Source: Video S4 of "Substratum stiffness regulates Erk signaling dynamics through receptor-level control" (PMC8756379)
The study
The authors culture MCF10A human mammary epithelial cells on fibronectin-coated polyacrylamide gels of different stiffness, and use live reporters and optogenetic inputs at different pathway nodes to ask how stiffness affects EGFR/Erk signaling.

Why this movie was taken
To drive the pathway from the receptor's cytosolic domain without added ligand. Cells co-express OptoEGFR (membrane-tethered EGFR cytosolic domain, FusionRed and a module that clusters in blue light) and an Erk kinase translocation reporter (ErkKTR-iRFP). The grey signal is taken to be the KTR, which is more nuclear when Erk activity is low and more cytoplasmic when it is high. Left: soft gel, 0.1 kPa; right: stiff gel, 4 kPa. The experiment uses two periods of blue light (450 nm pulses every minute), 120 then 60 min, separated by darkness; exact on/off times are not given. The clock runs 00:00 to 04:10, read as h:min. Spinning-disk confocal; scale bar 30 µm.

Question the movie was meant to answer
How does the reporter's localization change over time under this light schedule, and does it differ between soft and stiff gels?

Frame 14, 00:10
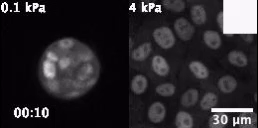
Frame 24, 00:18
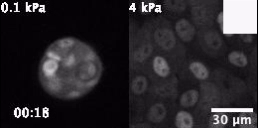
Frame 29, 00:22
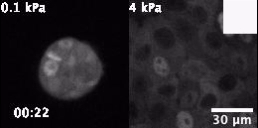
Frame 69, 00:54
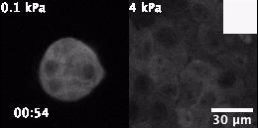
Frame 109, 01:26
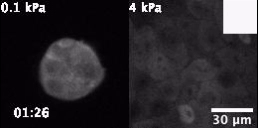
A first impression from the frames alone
Second activation is later and shallower, but the shutdown lag hardly changes. Seen: first KTR export comes 6-8 min after light in pulse 1 but about 10 min in pulse 2. Nuclei are widely inverted 12 min into pulse 1, but several invert only 18-26 min into pulse 2. The typical nuclear/cytoplasmic minimum is about 0.5, then about 0.7. After both light-off times refilling starts after a similar lag of roughly 5-10 min. The memory of earlier stimulation therefore sits in the on-path and not the off-path. Inference: lingering Erk-induced feedback (negative regulators or phosphatases), loss of OptoEGFR, or an incompletely reset reporter raises the activation threshold. The off-lag would be set by cluster disassembly and dephosphorylation steps that stay unaffected. Raised phosphatase levels alone might be expected to speed shutdown as well, so the asymmetry argues for an upstream change.

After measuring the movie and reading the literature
Cells answer a second light pulse more slowly
In one filmed patch of breast epithelial cells, all 15 tracked cells switched their Erk reporter on later and less strongly at a second light pulse than at the first, while the median response to light-off was about as fast both times; the source paper's own graph already shows this.

What could not be tested comes first. The movie has no receptor channel, no shutdown from the naive state and no perturbation, and none of the other opened movies has a second light pulse. Cause and site of any memory are therefore open.

MCF10A cells carrying a light-clustered EGFR tail send their Erk reporter out of the nucleus in blue light. The first reader saw that the second pulse acts later and less deeply than the first, while shutdown takes equally long. The pixels support this for 15 tracked nuclei in one stiff-gel field. With duplicated frames removed, the light marker is on at 10-130 and 160-220 min. Half of the nuclear signal was lost 8.1 min after the first light-on and 14.5 min after the second, later in 15/15; the minimum N/C was 0.47, then 0.65, shallower in 15/15. Fixed thresholds give 14-15 of 15 or 12-14 of 15 later, the few others in the second set never reaching the threshold in pulse 2. One soft cluster is delayed too.

Half-refilling took 10.8 and 11.0 min (p=0.28), but the first 15% came earlier after pulse 2 in 12/15 (p=0.007), perhaps because some cells were not yet level. So shutdown is similar, not proven identical. The plateaus are similar (0.82, 0.80), and the second response still dips below the first plateau: the overshoot is reduced, not gone.

The reporter was only partly reset at the second light-on. Replaying each cell's first-pulse export from its second-pulse start predicts half-loss at 9 min, and 15/15 cells were later than predicted, within a simple transport model. In 5 of 6 slow starters the slowing factor exceeded that of every fast cell. A raised threshold on unequal receptor drive would fit; that is inference.

Both shutdowns start from an adapted state, so they cannot show that the off-path lacks memory. The upstream claim has some support, since phospho-EGFR halves by 120 min, but light-recruited SOS also overshoots and declines. A weaker second light dose is not excluded.

The source paper already contains the finding. Its text says the second pulse returns cells to the steady level without a second stiffness-dependent peak, and Figure 4F plots the late second rise, the stragglers and the similar falls for 30 cells. The passages read do not comment on lag. Related optoFGFR work reports history-limited responses (PMC10237675) and unchanged off kinetics with the relevant feedback loops (PMC9189677). The finding is real but ordinary; only the cell-specific spread of delays is left, from one field.

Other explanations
1. Reporter not fully reset (pre-light N/C 3.5 then 2.2, lower in 15/15): true, but the replay moves t50 only from about 8 to 9 min, against 14.5 observed. Main cause: about 5%.

2. Loss or endocytosis of OptoEGFR: for, pEGFR halves by 120 min; against, the median late plateau is similar in both pulses. FusionRed not shown. About 35% as a main contributor.

3. Erk-induced feedback on SOS/Raf, or raised phosphatases: for, OptoSOS overshoot on stiff gel and known ERK-RAF and ERK-RSK2-SOS feedback (PMC9189677). About 50% as a main contributor, not exclusive of 2. The off times do not exclude phosphatases.

4. Light box not synchronous with real light, weaker second light, or CRY2 fatigue: a shared offset cannot explain the spread of pulse-2 t50 (11 to 47 min), but a dimmer dose or fatigue is not excluded. Figure 4F places the second light at the same times. About 10%.

5. Tracking, drift or bleaching: against, checks. Below 2%.

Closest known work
Nearest is the source, PMC8756379 (passages read, figures viewed): same cells, schedule and curves in Figure 4F. What is left is only a per-cell lag measurement and the rank-preserving spread of delays in one field.

PMC9189677 (passages read): optoFGFR with ERK-KTR. Repeated brief pulses give identical maximal amplitude, and adaptation kinetics after input ceases are the same across regimes (like the half-refill here). Responses depend on expression level; ERK-RAF and RSK2-SOS feedback identified. Differs: FGFR, brief pulses, no re-challenge after hours in the passages read.

PMC10237675 (passages read): MCF10A, optoFGFR, ERK-KTR; pulse detection depends on time since the previous pulse (about 70% at 10 min, nearly 90% at 15 min), with faster and slower cells. Differs: brief pulses, recovery within about 20 min.

PMC6864398 (passages read): repeated EGF pulses give falling ERK peaks over hours in PC-12 cells. Differs: ligand; no on-lag versus off-lag in the passages read.

PMC8473723 (passages read): light-activated FGFR2 in keratinocytes is down-regulated and loses light responsiveness, a long-term effect.

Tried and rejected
- First tracking pass misplaced cells a and d (d next to the light box); repaired with keypoints and box masking.
- Incomplete reporter reset as main cause: rejected by replay.
- Predictors of delay, none significant: reporter brightness rho 0.12 (p=0.67), pre-light N/C 0.37 (p=0.18), pulse-1 plateau 0.44 (p=0.10), fraction reset 0.06 (p=0.82).
- Earlier 15% refill after pulse 2 (12/15, p=0.007): reported as evidence against an unchanged off-start, possibly a baseline effect.
- 'No overshoot in pulse 2': withdrawn; the pulse-2 minimum is below the pulse-1 plateau (p=1e-4).
- Late activation with faster off in pulse 2 (rho -0.76): may follow from slow cells being shallower at light-off; it means off time is not wholly independent of history. Not claimed further.
- Estimated export reaching a fixed level (k/a=1): later in pulse 2 in 12-14 of 15, not all.
- OptoSOS movie as control: only one pulse, so no test.

